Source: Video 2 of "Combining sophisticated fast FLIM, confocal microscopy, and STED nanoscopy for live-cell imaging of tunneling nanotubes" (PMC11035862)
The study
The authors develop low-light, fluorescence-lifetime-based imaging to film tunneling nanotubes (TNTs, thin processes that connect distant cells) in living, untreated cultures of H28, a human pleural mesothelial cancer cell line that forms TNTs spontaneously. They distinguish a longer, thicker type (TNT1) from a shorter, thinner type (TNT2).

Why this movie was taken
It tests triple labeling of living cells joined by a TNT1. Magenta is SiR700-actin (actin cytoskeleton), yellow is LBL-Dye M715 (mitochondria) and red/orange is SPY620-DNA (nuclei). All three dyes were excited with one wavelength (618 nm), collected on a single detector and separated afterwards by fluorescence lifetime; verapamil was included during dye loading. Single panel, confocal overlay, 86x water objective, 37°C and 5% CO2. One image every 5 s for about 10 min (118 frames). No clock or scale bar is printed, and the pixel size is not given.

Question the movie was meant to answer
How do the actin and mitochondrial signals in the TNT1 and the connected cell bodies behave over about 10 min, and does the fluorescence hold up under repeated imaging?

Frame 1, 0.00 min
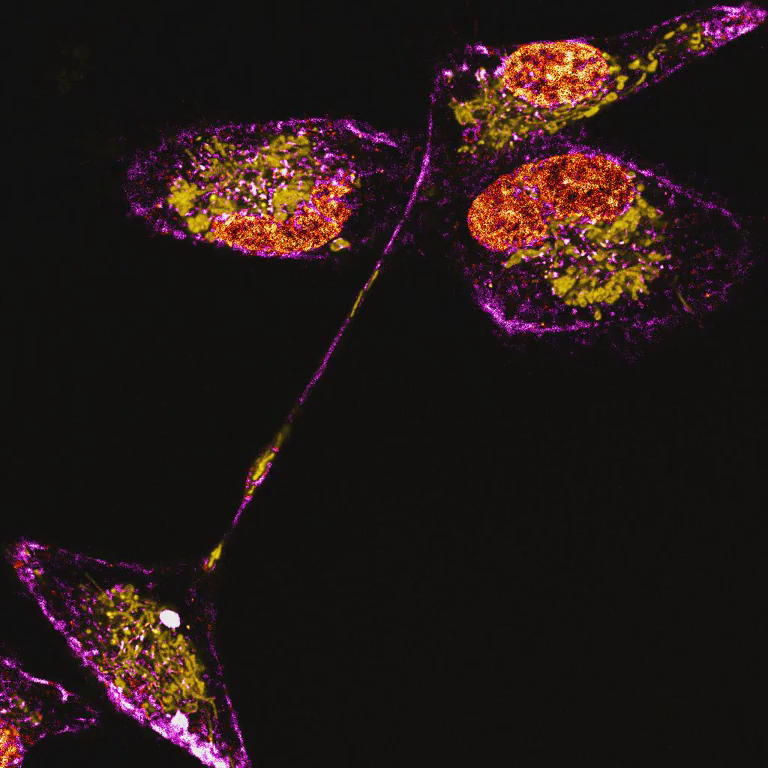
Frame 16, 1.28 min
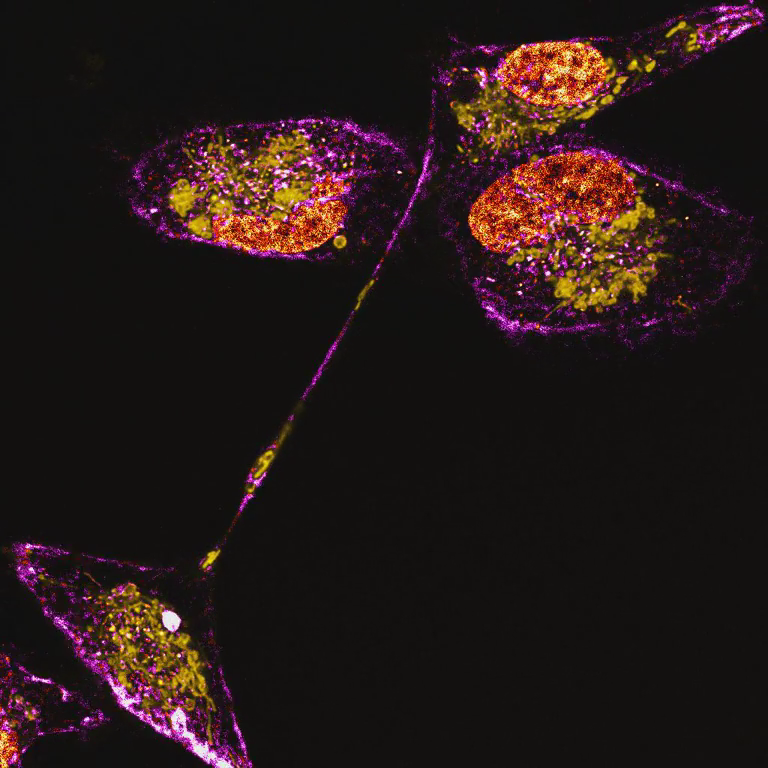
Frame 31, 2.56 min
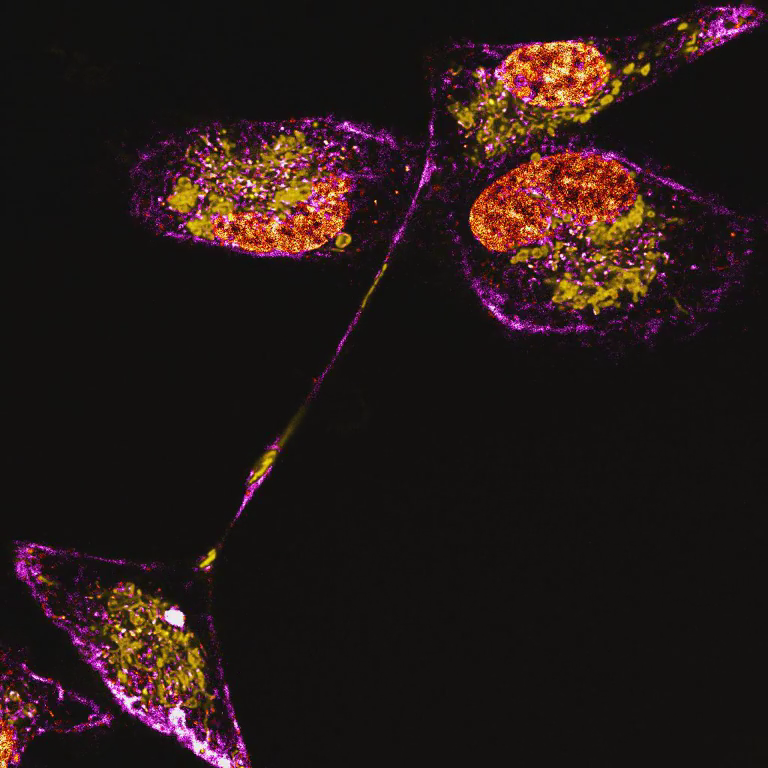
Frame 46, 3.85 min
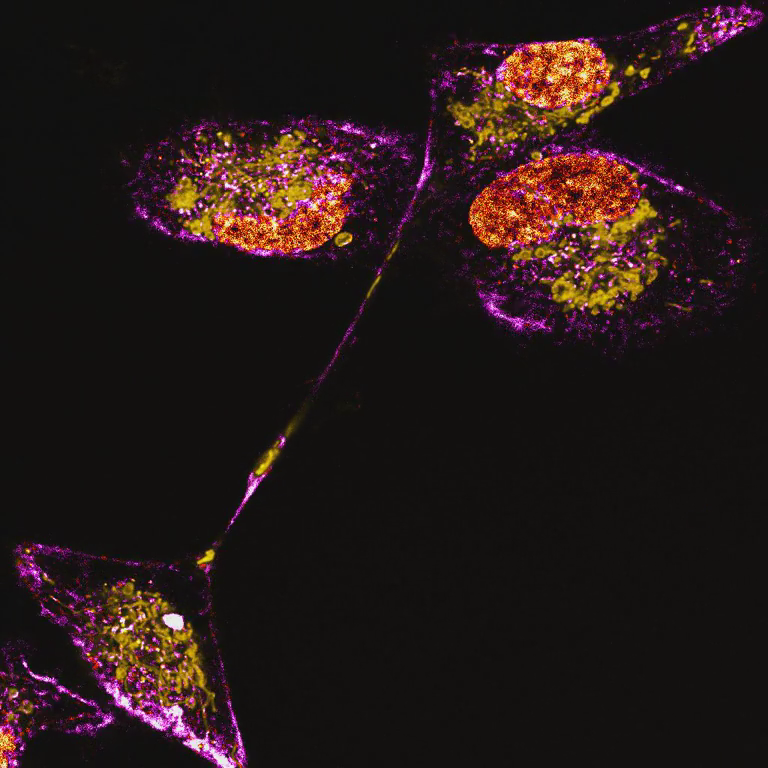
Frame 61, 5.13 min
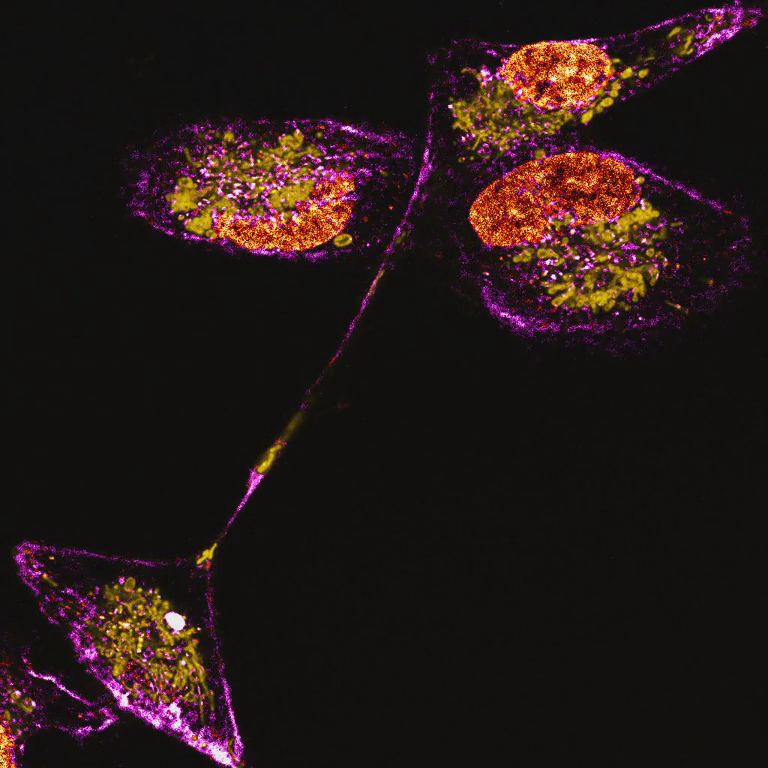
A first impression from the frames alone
Two side-by-side mitochondrial threads first converge, then move independently and separate. Seen: two overlapping threads draw together by about 1.3 min, with the far end slipping back. From about 2.1 min the leading one advances toward the cell group while the trailing one lags, with a gap from about 3.1 min. Known: cryo-electron microscopy in other cells shows that some TNTs are bundles of thinner parallel tubes. Inference: independent motion within one apparent tube could mean separate membrane lanes, two mitochondria passing in one lumen, or one organelle pulled apart. The initial reversal suggests opposing forces rather than simple one-way transport.

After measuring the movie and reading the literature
Two mitochondrial threads meet, overlap and part
In one thin bridge between cancer cells, two thread-like mitochondrial segments slid toward each other, lay partly side by side for about a minute and then separated at different speeds; whether they were two mitochondria throughout or were joined for a time cannot be told.

The tests that would settle this were not possible: nothing in the movie labels the membrane, and both threads carry the same mitochondrial dye. The one signal test I could run also went against the simplest reading.

Tunneling nanotubes can carry mitochondria between cells. The first reader saw two threads in one tube converge and then part, and asked whether they run in separate membrane lanes.

The movement is real, once, in one tube. Frames 1-2 show two rods nearly end to end. By 1.4 min both outer ends have moved inward, at about 1.9 and 1.55 µm/min, and the combined extent has fallen from 54.5 to 33 px (scale). The middle then widens from 3 to 5-7 px with two faint ridges and a small loop. The upper segment leaves at about 3.0 µm/min and the lower follows at about 1.4 µm/min; from frame 37 the gap is at background level. Drift is 0-3 px and bleaching is slight. The segments never exchange order.

I still favour two mitochondria moved independently, at about 55%. Two rods go in and two of roughly similar length come out. But two full rods side by side should double the signal, and 10 of 10 frames gave only 0.94-1.25 times; total signal fell by about 20%. Loss of focus could explain this, but that is untested. A bridge at 0.35-0.73 of rod brightness joins them in all of frames 3-15, and the starting gap rests on two frames. One mitochondrion that buckles and divides, or a brief fusion, therefore stays open. The wide stretch grows as overlap predicts (r=0.80), but buckling predicts that too.

Separate lanes have no direct support. The threads end on one line, and an H28 tube in Fig 7B shows mitochondria between two actin walls, though it is another tube. Opposed motor forces are plausible but untested.

The full sequence was seen in 0 of 3 other movies; side-by-side threads alone in 2 of 3.

The source paper already follows these two threads: Fig 4A2-A5 arrows them at four times and the text gives differing rates. It also reports backtracking, two-way motion and fission in TNT1. Two-way, stop-and-go mitochondrial motion is known in B-lymphoma nanotubes, and fusion followed by fission in cell bodies. What remains new is a close record of one approach and partial overlap, which is of modest interest.

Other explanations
1. One mitochondrion, S-shaped and faintly linked at the start, that buckles, is straightened and divides at about 2.8-3.1 min: about 25%. For: bridge at 0.35-0.73 of rod brightness in 13 of 13 frames 3-15; no doubling of line signal; beading then a clean gap from frame 37. The paper reports fission in Video 3. Against: gap of 0.12-0.23 in frames 1-2.

2. Two mitochondria that fuse briefly and divide ('kiss and run'): about 12%. For: gap (frames 1-2), bridge, gap; the lower/upper signal ratio goes from 1.3-1.6 to 1.0-1.1. Against: no matrix marker; tilt, focus or unmixing could shift the ratio, and a bridge can be mere contact.

3. Separate membrane lanes: about 6%. For: bundles are known in neuronal cells. Against: the threads end on one common line; individual tubes there average 123 nm. No membrane label here, so not excluded.

4. Artefact (drift, bleaching, splicing): under 2%. Unmixing is a caution: actin (1.64 ns) and mitochondrial (1.26 ns) lifetimes lie close together and overlap in the phasor plot (Fig S3B), so fine detail of who lies beside whom is weak.

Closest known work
Nearest: PMC11035862 (source; passages and figures opened). Same two threads arrowed with different rates. Left as new: only the 5 s detail of mutual approach and brief partial overlap in this one tube.

PMC11011538 (opened by passages): both-way, stop-and-go mitochondrial transport in B-lymphoma nanotubes with kinesin and myosin VI. Same kind of motion; no side-by-side overlap in the passages read.

PMC6341166 (opened by passages): neuronal TNTs as bundles of thin tubes, one shown with mitochondria. Supports the lane idea only by analogy.

PMC7174938 (opened by passages): TNT1 of PC12 and HBEC-3 cells, 100-650 nm wide with a clear channel.

PMC3359327 (opened by passages): fusion then fission in HeLa and MEF cells; not in nanotubes.

PMC5833423 (not opened, listed): mitochondria moving along microtubules in cardiac nanotubes.

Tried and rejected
- Line-signal doubling: first estimated at about 1.3 times; repeated per frame, 0.94-1.25. Counts against two full-strength rods side by side.
- Signal conservation: falls about 20% during overlap. Against a simple sum of two rods in focus; a buckled single thread should also conserve it, so it does not choose between them.
- Width against predicted overlap: r=0.80, but buckling predicts it too; the wide stretch was also longer than predicted in several frames (e.g. 7 px against 0-1.5 in frame 8).
- End detection on the raw green channel in a check picked up actin; its predicted overlaps are discarded.
- Actin lying between rods as a wall: rejected because of close lifetimes and unmixing.
- A merge in the lower varicosity is a different event.

